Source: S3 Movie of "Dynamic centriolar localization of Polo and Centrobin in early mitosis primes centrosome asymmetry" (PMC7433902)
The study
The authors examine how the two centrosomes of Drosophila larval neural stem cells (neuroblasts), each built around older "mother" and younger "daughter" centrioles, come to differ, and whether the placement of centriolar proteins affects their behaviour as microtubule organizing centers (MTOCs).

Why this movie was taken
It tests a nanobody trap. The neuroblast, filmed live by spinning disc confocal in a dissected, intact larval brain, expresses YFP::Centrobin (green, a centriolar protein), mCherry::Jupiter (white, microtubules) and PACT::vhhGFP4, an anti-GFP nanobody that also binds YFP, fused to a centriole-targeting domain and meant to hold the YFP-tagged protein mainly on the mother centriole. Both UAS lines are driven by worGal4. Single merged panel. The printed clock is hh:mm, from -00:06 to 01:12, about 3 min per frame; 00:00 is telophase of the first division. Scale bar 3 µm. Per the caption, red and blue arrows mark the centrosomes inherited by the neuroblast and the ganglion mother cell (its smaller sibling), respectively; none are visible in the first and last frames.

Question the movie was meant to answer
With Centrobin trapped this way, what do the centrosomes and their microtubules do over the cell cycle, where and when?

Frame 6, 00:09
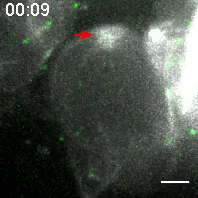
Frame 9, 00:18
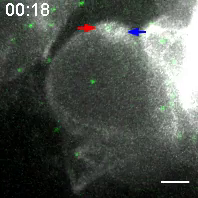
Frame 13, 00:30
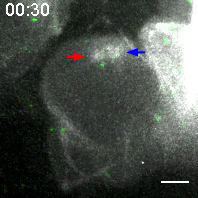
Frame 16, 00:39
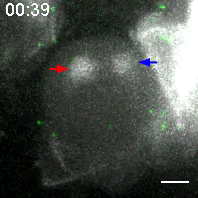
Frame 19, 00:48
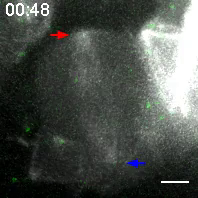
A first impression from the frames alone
The ganglion mother cell's Centrobin body moves to the neuroblast border and stays there. Seen: one Centrobin focus lies deep in the small daughter at 00:09 and shifts in nearly every frame until about 00:27-00:30, ending at the contact with the neuroblast. By eye it covers about 5-6 µm, or roughly 4 µm after allowing for drift of the cell's far corner. It then stays at or near this border for the rest of the movie. A short linear Jupiter bundle runs from it into the cell around 00:21-00:45. Inference: the steady approach followed by long residence looks more like directed centrosome migration and docking, perhaps toward the last division site, than random drift. The notes record the focus and its small Jupiter patch but not this journey. Whether the trap causes it is unknown, because normal ganglion mother cells may do the same. The bundle could also belong to the cell border.

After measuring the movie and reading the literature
Daughter-cell centrosome body approaches its stem-cell border
In one filmed fly brain cell (1 of 1 that could be followed), a centrosome-like spot in the small daughter moves about 3.7 µm away from the cell's far corner towards the side touching the stem cell over about 20 minutes and then mostly stays near it, but whether this is normal, directed or caused by the trap is untested.

First, the limits. This is one daughter cell in one movie. None of the five other movies opened gives a track. A 3D track, a centriole marker, an untrapped comparison and a microtubule or dynein test are missing, so cause and mechanism are untested. The suggested target, the last division site, came out against: the midbody lay on the other side of the daughter, at least 2 µm from where the focus ended (inference).

What is seen is an approach. When the neuroblast divides, its small daughter inherits the basal centrosome. A weak green signal at the basal pole leads, with a gap at frame 3, to a focus deep in the daughter at 00:09. Until 00:30 its distance from the far corner grows from 2.7 to 6.2 µm, net 3.7 µm over a 4.6 µm path. Registration gives about 5.6 µm from 00:03, so whole-field drift is not the cause. A Jupiter patch goes with the focus. By 00:24-00:33 it is about 0.4-1.2 µm from the bright neuroblast-side ridge.

Long residence is weaker. Between 00:36 and 00:45 no dependable ridge was found and the focus sits about 1 µm back. From 00:48 to 01:09 it lies almost on a ridge, then about 1 µm off at the end. Extra foci in frames 14, 15, 20 and 24 weaken identity. "Mostly near the border" is fair; "docks" is not shown.

Directed transport is plausible only. Equal random steps would be this straight in 1.3% of trials, but the test was chosen afterwards and uses seven intervals in two dimensions. Later steps are as large as the early ones, and the border moves towards the focus while the cell changes shape.

In S2, with Centrobin fused to PACT, a large focus with microtubules sits at the neuroblast border for about 27 minutes, but already at telophase, so it may belong to an older daughter. S1 foci are too faint, S4 too crowded, S5 and S6 lack a clean daughter centrosome. No claim about the trap follows.

The source does not report it: S4 Fig G shows this movie with only the neuroblast centrosomes boxed, and Fig 6, the searched text and the review file follow neuroblast centrosomes. Mammalian centrioles are known to move towards the sister cell after division at similar speed, and the neuroblast/daughter interface has known features. What is left is a single track in a fly daughter cell: a possible new case of known behaviour.

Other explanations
1. Rotation or reshaping of the daughter carries a cortex- or nucleus-attached centrosome (about 22%). For: corner and border both move and the border comes towards the focus at f10-13. Against: the corner distance more than doubles.
2. Undirected wandering of an ordinary centrosome (about 12%). For: the source says the inactive mother centrosome in neuroblasts migrates randomly; steps after f13 are as large; p 0.013 is post hoc and on seven intervals. Against: straightness 0.81.
3. Linking error or a focus from another cell (about 6% for f6-14, higher later). For: extra foci at f14, f15, f20, f24. Against: Jupiter patch travels with the focus.
Separate question, not a rival: whether the trap causes it cannot be tested; wild-type S1 daughter foci are too faint.

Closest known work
Nearest opened: PMC2893098 (passages). In mammalian lines centrioles leave the pole, often travel along the nuclear envelope in one direction towards the intercellular bridge; 0.13-0.35 µm/min. Same: movement from the pole to the sister-facing side, similar speed (here 3.7 µm in 21 min, about 0.18 µm/min). Differs: cultured cells, bridge as target, often returning.
PMC6138640 (passages): the neuroblast/last-born GMC interface has midbody, septins and membrane extensions and helps orient the next division. Differs: no GMC centrosome track in the passages read.
PMC7433902 (source, passages): same movie, neuroblast centrosomes only.
PMC3271965 (not opened, search listing only): centrioles of later fly neurons lack gamma-tubulin.
Left as new: one track of a fly ganglion mother cell centrosome-like body approaching the neuroblast contact. Eight searches found no such track; papers outside open access were not reachable.

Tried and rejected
Whole-field drift alone: rejected (corner distance, outside body, registration). Noise speck: rejected for f6-13. Midbody docking: not supported. Same journey elsewhere: S1 foci too faint; S2 focus already at the border at telophase; S4 Asl::GFP too crowded, a pair near the border at 00:09-00:12 cannot be linked; S5 shows midbody and compact Polo bodies without a clean centrosome; S6 border label only. First registration script failed, rerun.

